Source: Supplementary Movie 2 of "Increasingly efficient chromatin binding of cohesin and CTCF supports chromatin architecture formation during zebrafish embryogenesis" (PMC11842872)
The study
The authors track single molecules of the cohesin subunit Rad21 and of CTCF in nuclei of live, developing zebrafish embryos, to measure how these proteins move and bind chromatin at different stages.

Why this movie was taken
It is an example of Rad21 mobility at shield stage; a companion movie shows the 64-cell stage. Embryos were injected at the 1-cell stage with mRNA for HaloTag-Rad21 (HT-Rad21) and the nuclear membrane marker eGFP-Lap2β; no inhibitor or morpholino is mentioned for this movie. Left: HT-Rad21 labelled with the dye JF549, sparse enough to see single molecules as bright spots. Right: the Lap2β signal of the same nucleus. Imaged by reflected light-sheet microscopy under continuous illumination, 11.7 ms per frame; printed clock 0.00 to 1.16 s. Scale bar 5 µm. The dashed outline is probably the nuclear tracking region; blue circles and coloured dots or lines are probably software detections and tracks (the caption does not explain them).

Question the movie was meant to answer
How do individual Rad21 molecules move within the nucleus at this stage, over about a second?

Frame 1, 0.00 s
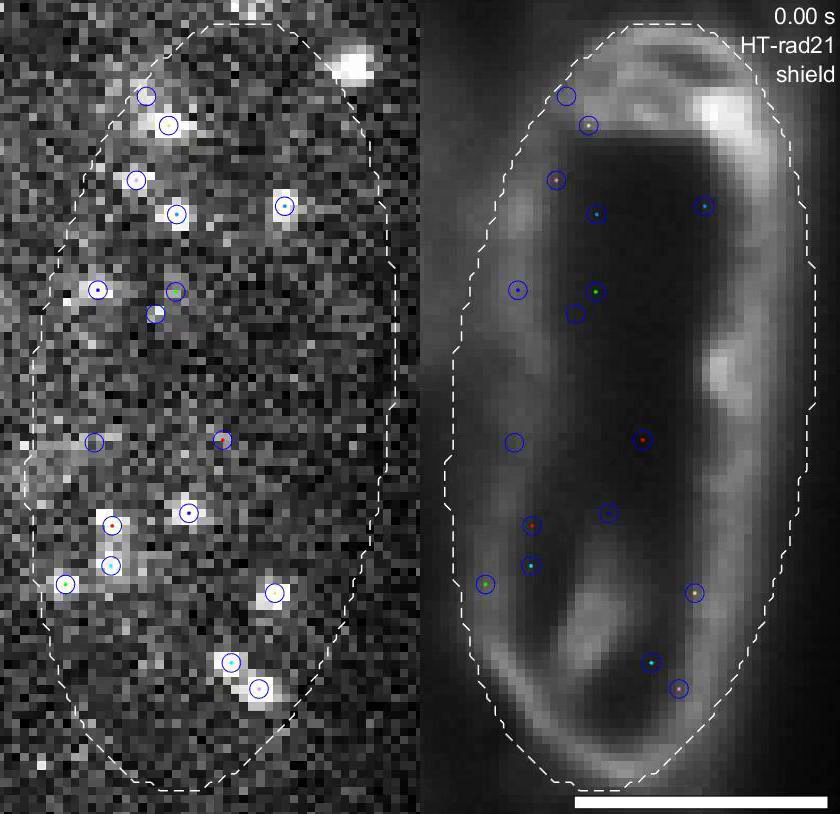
This is a single nucleus in a shield-stage zebrafish embryo, around the onset of gastrulation and after the genome has been switched on. Rad21 is the kleisin subunit that closes the cohesin ring around Smc1 and Smc3. From other work, Nipbl supports cohesin loading and loop extrusion, CTCF can halt extrusion, and Wapl releases the ring, so at any moment some Rad21 is held on chromatin while some diffuses through the nucleoplasm. Because HT-Rad21 comes from injected mRNA, some may also lack ring partners: in mouse stem cells, even weakly overexpressed Rad21 mostly diffuses freely (PMC5446243). Tracking every 11.7 ms should separate these states: bound Rad21 can only jiggle with its chromatin, whereas free Rad21 should travel far or blur out between frames.

The nucleus is probably in interphase, because Lap2β, an inner nuclear membrane protein, forms a continuous rim around a dark interior in a nucleus about 15 µm long. Brighter Lap2β patches on the rim and inside suggest membrane folds or obliquely cut envelope. About 17 Rad21 detections are scattered through the nucleus, but only the few labelled molecules are seen, so their pattern is not a map of cohesin. Many are compact and bright, as expected for molecules that barely moved during the exposure; the fainter ones may be moving, out of focus or noise. One frame cannot yet tell bound from free.

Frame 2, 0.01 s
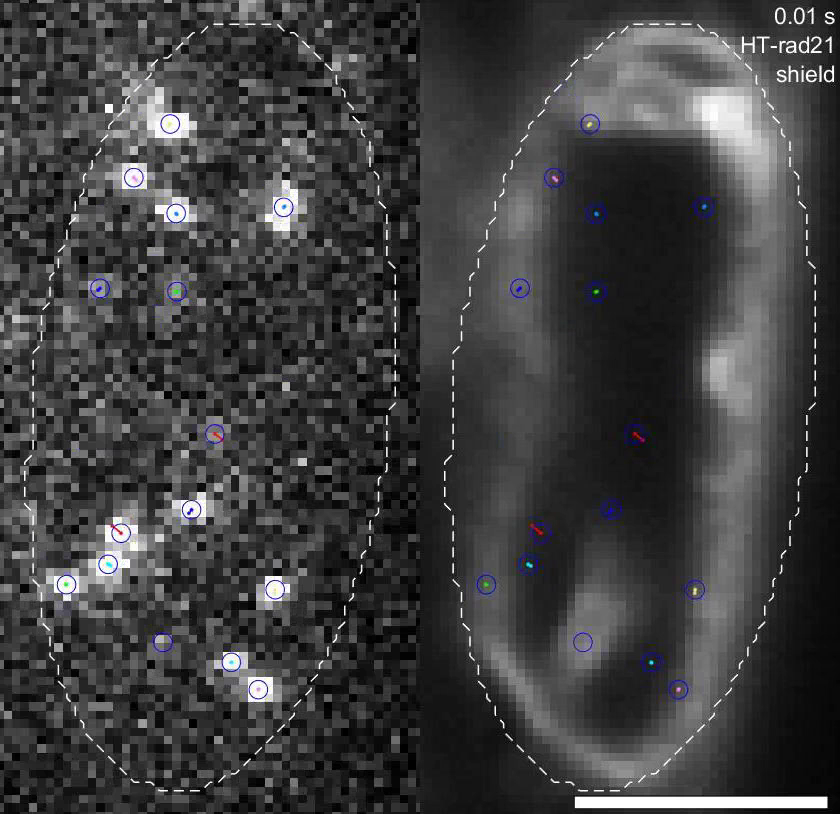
Over one 11.7 ms step, most of the visible Rad21 stays put, as expected if many of these cohesin complexes are held on chromatin. Of about 14 molecules linked between frames, some 12 shift by less than about 0.1 µm, and several bright ones hardly at all. Steps that small can come from chromatin jiggling plus localization error, so they do not yet prove binding.

Two molecules, one near the middle of the nucleus and one toward its lower left, move about 0.2 µm in different directions. Such steps suggest diffusing or only briefly held Rad21, although the central spot is faint and poorly localized. Three weak detections vanish and one appears. Free molecules crossing the thin focal layer could do this, but so could blinking, bleaching or noise. Fast molecules are also harder to detect and link, so the immobile share is probably overestimated. The bright molecules share no common shift, which argues against whole-nucleus drift; the Lap2β view is the same still image in both frames, so it cannot report movement.

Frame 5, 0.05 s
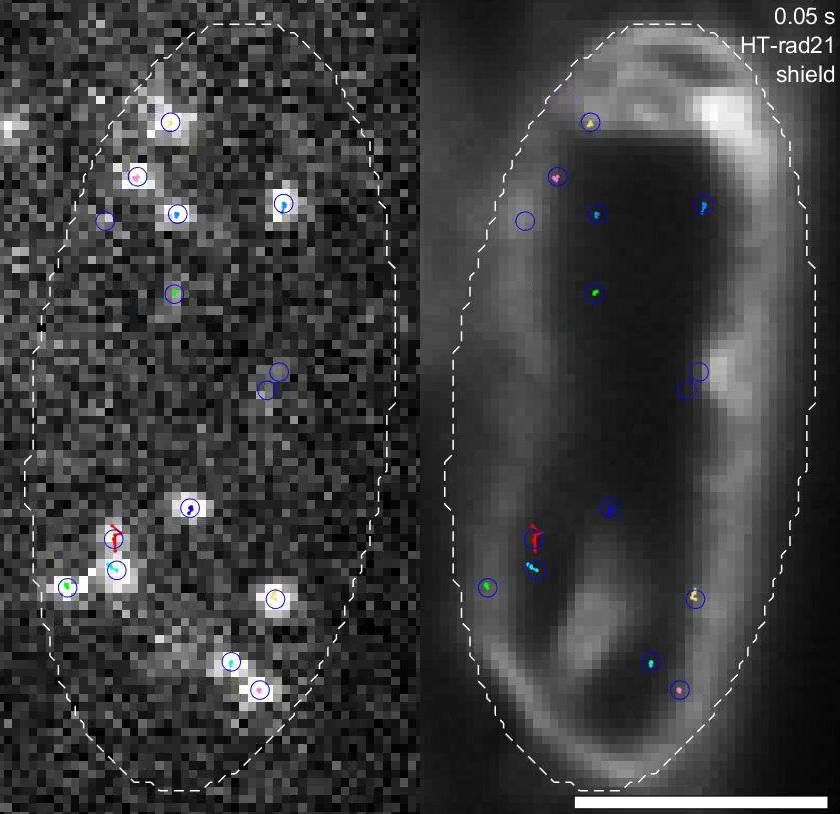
Twelve Rad21 molecules can be followed across these three steps, about 35 ms, and nine end within roughly 0.1 µm of where they began. Freely diffusing cohesin would probably have spread several tenths of a micrometre by now, so this strengthens the case that these molecules are chromatin-held, although 35 ms cannot separate stable loops from brief contacts.

The mobile molecule at lower left goes back and forth, with steps up to about 0.3 µm, ending only about 0.2 µm away. That looks more like motion around a local site than free escape, but a bright neighbour overlaps its signal and could distort its position.

A faint detection near the envelope is linked to one about 0.65 µm farther inward a frame later, then is lost. It is the best candidate yet for free Rad21, though a single link could be noise. The faint central mover I read as possibly diffusing disappeared after one step, so that evidence is weak.

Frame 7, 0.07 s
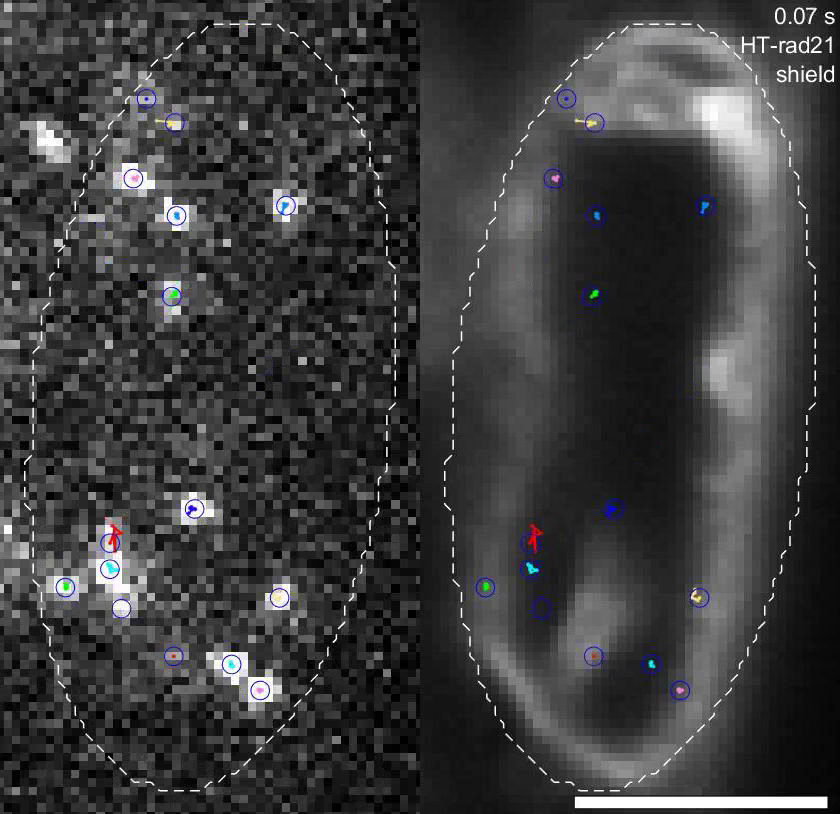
Most of the visible Rad21 remains locally confined, as expected for cohesin riding on chromatin. All 12 molecules followed at 0.05 s are still linked two steps later, within about 0.15 µm of where they were, and most have compact tracks. The lower-left mover again steps out and back by 0.2-0.3 µm, which favours local motion over free escape, though its bright neighbour still blurs its position.

The Rad21 nearest the upper envelope dims abruptly, then its track jumps about 0.25 µm sideways and 0.35 µm back. It may have loosened or left focus, but bleaching followed by links to noise would look similar. Three new detections could be arrivals into focus, blinking or noise; one is bright, beside the lower-left group. The three weak ones are gone.

A bright spot outside the outlined nucleus travels roughly 0.8 µm in two steps and smears, as a diffusing particle would. It is possibly cytoplasmic HT-Rad21 or an aggregate, so it says nothing direct about nuclear cohesin.

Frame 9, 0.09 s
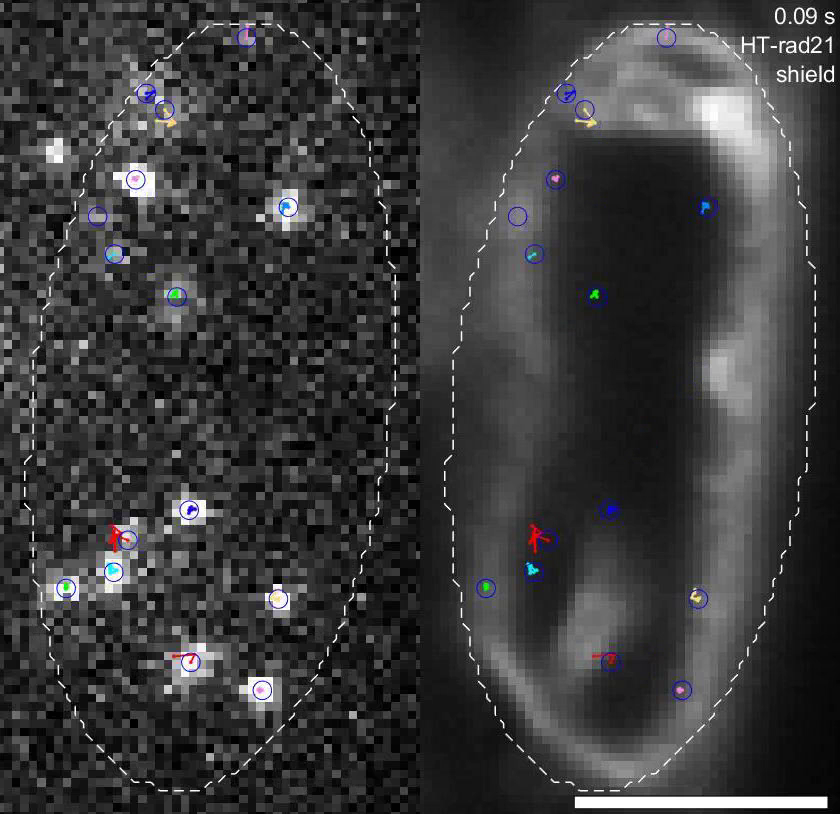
Chromatin-bound cohesin still dominates: eight of the 12 followed Rad21 molecules stay within about 0.1 µm over these two steps, bringing their confinement to about 90 ms. Two long-held molecules are lost. The upper central one dims for one frame and then disappears without moving far, so bleaching, blinking or leaving focus all fit.

The other, a bright molecule near the lower envelope, vanishes in one step as a bright spot appears about 0.75 µm away, with faint smeared signal between. It may have come loose and diffused, with the tracker wrongly linking the new spot to a weak detection nearby. Loss of one molecule and arrival of another would look the same.

The lower-left mover takes two more 0.2-0.3 µm steps, this time mostly in one direction and beyond its earlier range, so local tethering is less secure. The bright detection beside that group smears and is lost, as a transient visitor might. Outside the nucleus, the moving spot slows to 0.1-0.2 µm steps, so simple fast diffusion no longer describes it.

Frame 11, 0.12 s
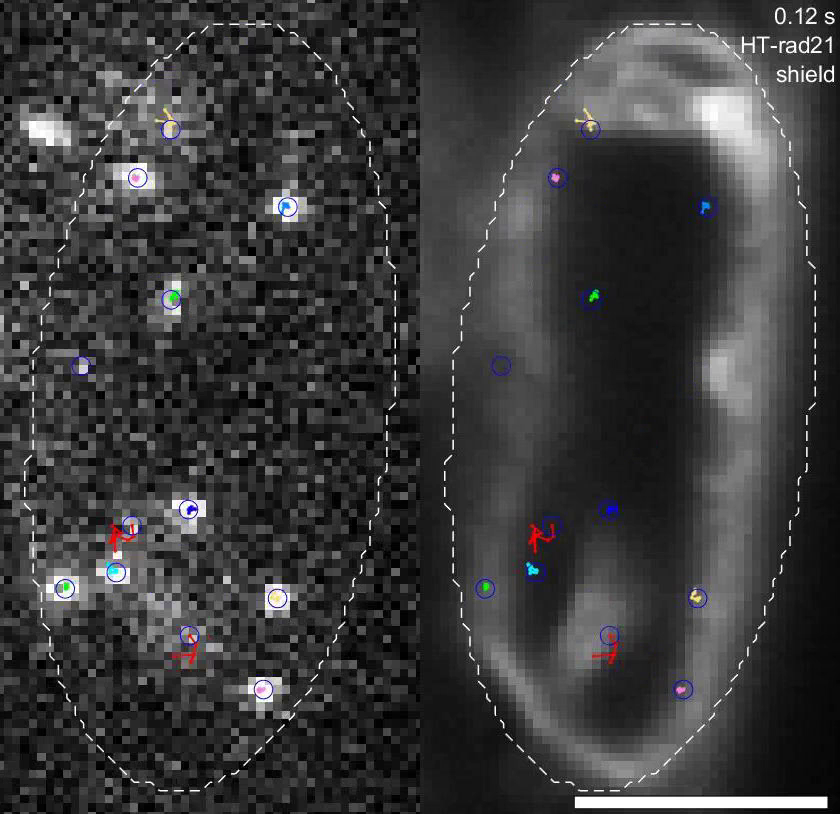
Rad21 now separates more clearly into a confined majority and a loose minority. The same eight bright molecules remain within about 0.12 µm, so they have held position for nearly 120 ms, consistent with cohesin carried by chromatin. This is still too short to distinguish loaded rings from brief binding.

The bright spot that appeared near the lower envelope does not settle. It dims in one step and then spreads into a haze about 1 µm across, while its track moves some 0.5 µm. That fits an unbound Rad21 diffusing through or out of the focal layer, although the tracker's final position in the haze is uncertain. Whether it was the molecule lost earlier remains unresolved.

The lower-left mover drifts another 0.3 µm away from its starting site, further weakening local tethering. Two weak tracks near the envelope step about 0.2 µm and disappear, through escape, bleaching or noise. Outside the nucleus, the bright particle smears and speeds up again, suggesting uneven cytoplasmic motion.

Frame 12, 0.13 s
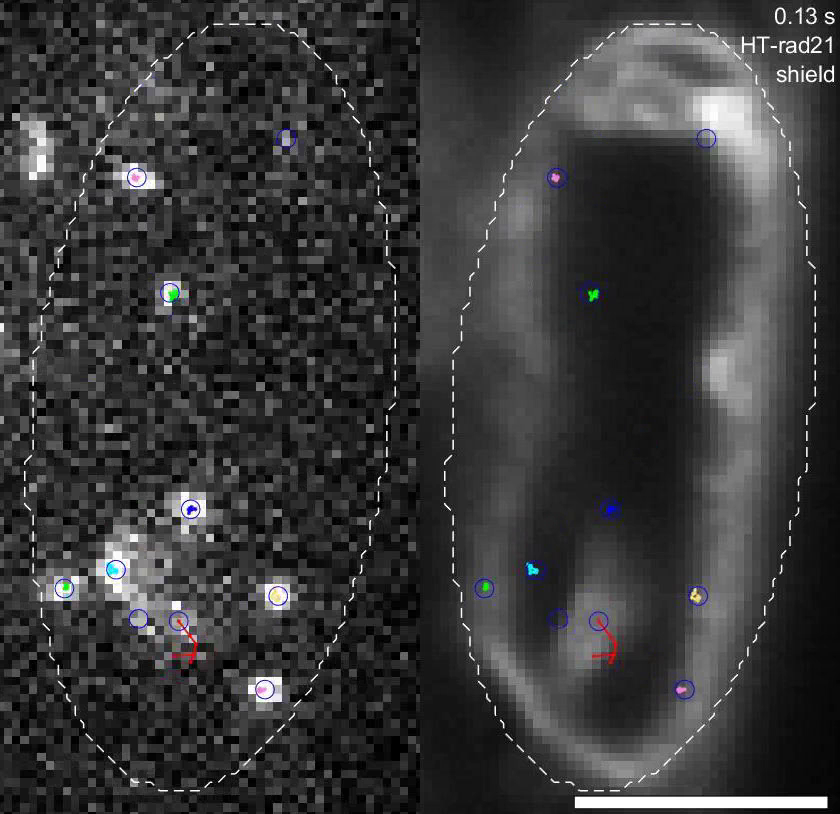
The confined, probably chromatin-held Rad21 population drops from eight to seven in this one step, and the seven survivors each move by about 0.1 µm or less. The eighth, near the upper right envelope, was bright and compact one frame ago and is now gone. Such abrupt loss without prior drift fits single-dye bleaching or blinking, although rapid release cannot be excluded. The faint new detection about 1.4 µm away is probably unrelated, since covering that distance in 11.7 ms would be very fast for cohesin.

The lower-left mover's track ends as a haze roughly 1 µm across brightens around its bright, confined neighbour. The mover may have sped up and blurred, but another diffusing or defocused Rad21 could produce the same haze. Nearby, the loose molecule's track steps another 0.3-0.4 µm, though still through diffuse signal where its position is uncertain. The weak track at the upper envelope is also lost. Outside the nucleus, the bright particle smears along a new direction, so it keeps moving.

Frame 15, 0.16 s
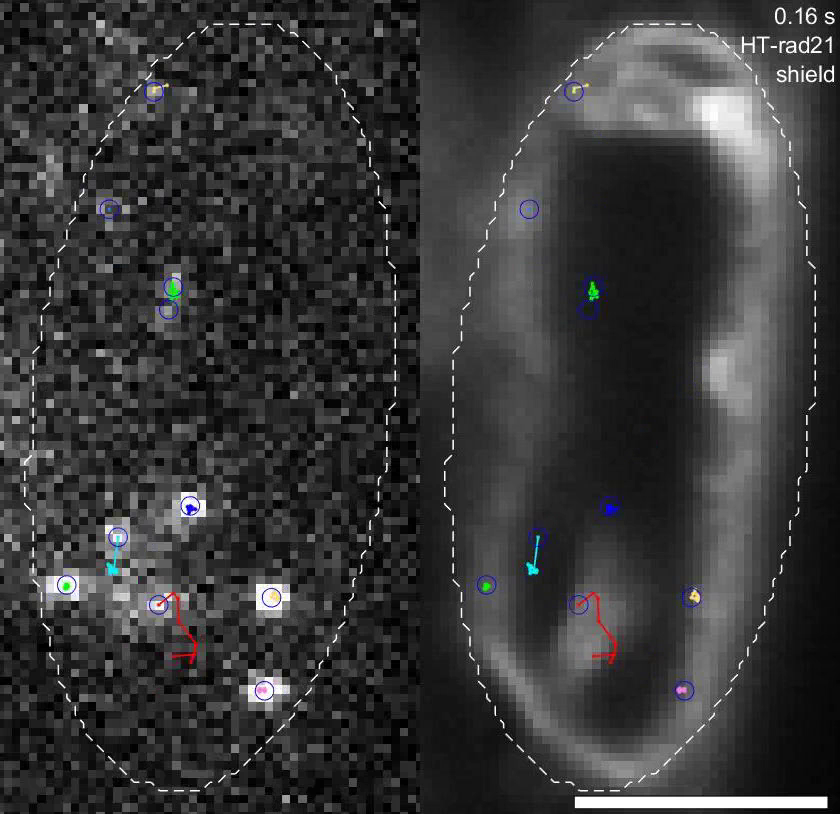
The clearly confined, probably chromatin-held Rad21 falls to four molecules, each still within about 0.12 µm of its position three steps ago. Their confinement now spans roughly 160 ms, and they share no common drift.

The other three diverge. The upper-left molecule stays bright and compact, then vanishes in one step, most simply by bleaching or blinking; the weak detection about 0.8 µm away is probably not the same molecule. The mid-nuclear Rad21 dims and its signal stretches, intermittently split into two detections about 0.45 µm apart. It may be moving within the exposure or leaving focus, or a second molecule may overlap it.

At lower left, the confined neighbour's signal brightens and elongates before its track jumps about 0.6 µm. Rad21 release could do this, but the brightening suggests overlap with another molecule, followed by a switched link. The loose molecule's track keeps moving in uneven steps of 0.1-0.5 µm through haze. Outside the nucleus, the particle fades to a faint smear, probably leaving focus.

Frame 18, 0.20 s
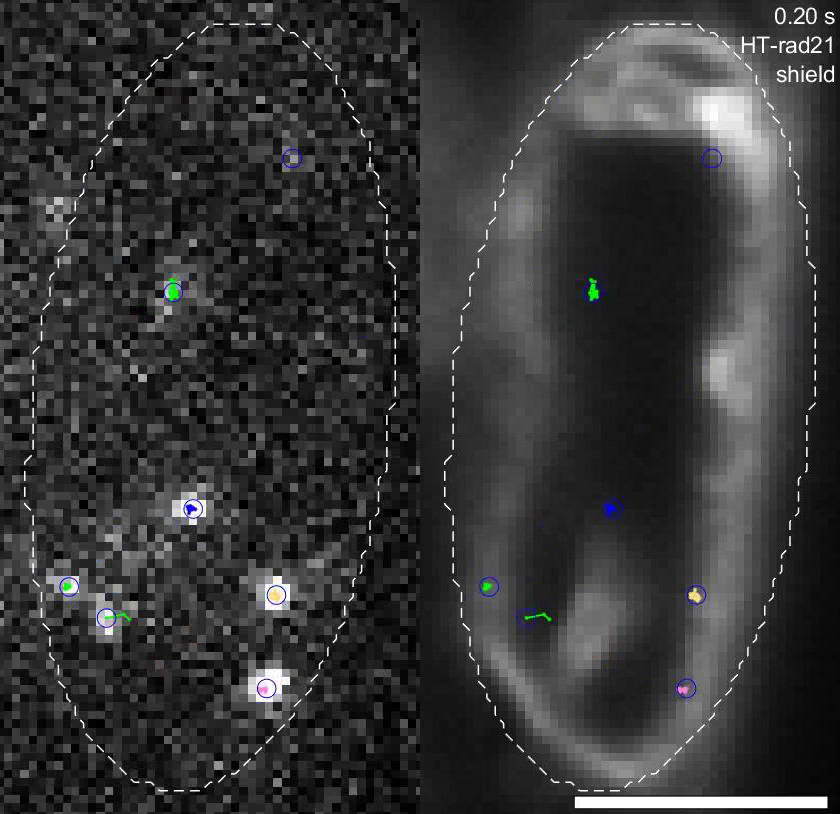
The four clearly confined Rad21 molecules stay within about 0.12 µm of their positions, extending their hold to roughly 200 ms, as expected for cohesin riding on chromatin. The mid-nuclear Rad21, which I had set apart as possibly loosening, brightens, stretches and compacts again at its old site. It therefore probably remains locally held, flickering or shifting slightly in focus over about 0.4 µm.

At lower left, a bright, compact Rad21 emerges at the edge of the haze, steps about 0.15 µm and then 0.35 µm toward the envelope. A diffusing molecule that briefly slowed could do this. It might be the loose molecule or the former confined neighbour, but both old tracks persist weakly before ending, so its identity is unresolved.

The confined molecules still share no common drift, so the lower-left steps belong to that molecule and not to a moving nucleus. Lap2β remains the same still image and says nothing about envelope movement at this speed.

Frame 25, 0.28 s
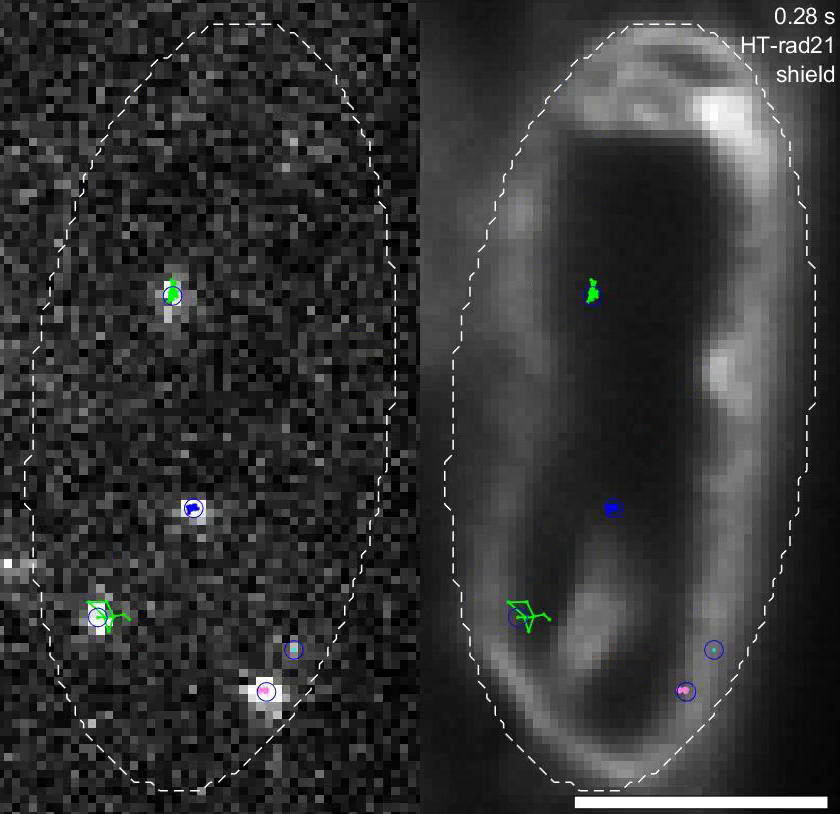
The clearly confined, probably chromatin-held Rad21 halves from four molecules to two. The pair beside the lower left and lower right envelope stays bright and compact until 0.21 s, then both vanish in one step and are still absent at 0.28 s. Coincident bleaching is simple, but a dark state of the dye or rapid release remains possible; a small focus shift is less likely because the two survivors stay bright. Those survivors keep within about 0.1 µm, taking their hold to roughly 280 ms. The upper mid-nuclear Rad21 dims and recovers near its old site, supporting local retention.

The lower-left mobile Rad21 takes steps of 0.3-0.5 µm, turns back, then slows and ends bright and compact. Its whole path spans under 1 µm, so it is probably exploring locally or briefly contacting chromatin rather than escaping.

Beside the lower mid-nuclear survivor, a haze about 1 µm across condenses into a weak spot that drifts away and disappears by 0.27 s. A diffusing Rad21 briefly slowing in the focal layer would look like this, while the confined molecule next to it does not move.

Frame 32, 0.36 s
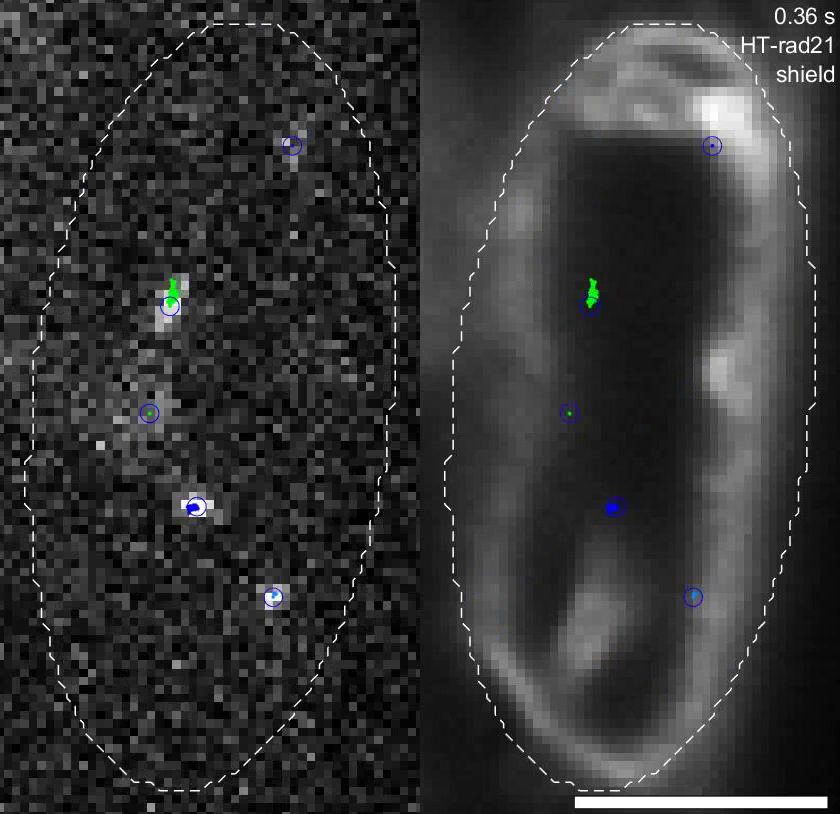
Of the two clearly confined survivors, one is lost. The Rad21 near the lower envelope dims at 0.29 s without shifting and is gone at 0.30 s; bleaching, loss of focus or release all fit. The lower mid-nuclear molecule stays within about 0.1 µm, extending its hold to roughly 360 ms, probably by riding on chromatin.

A compact Rad21 lights up near the lower right envelope at 0.32 s, about 0.05 µm from where one vanished after 0.21 s, and moves by only about 0.1 µm through 0.36 s. So close a match suggests one complex whose dye went dark for about 0.1 s, but the spot returns at only about 60% of its former brightness while its neighbour keeps its own, so a second labelled cohesin held at the same place remains possible.

The formerly mobile lower-left Rad21 now stays within about 0.3 µm from 0.28 to 0.35 s, dims and recovers in place, then vanishes in one step. This slowdown strengthens the idea of a passing chromatin contact, though local crowding could also hold it. The upper mid-nuclear molecule stretches and shifts about 0.2 µm, still near its site. Roughly 2.4 µm from it, toward the nuclear middle, a haze about 1 µm across appears at 0.36 s, as expected of a fast or defocused molecule.

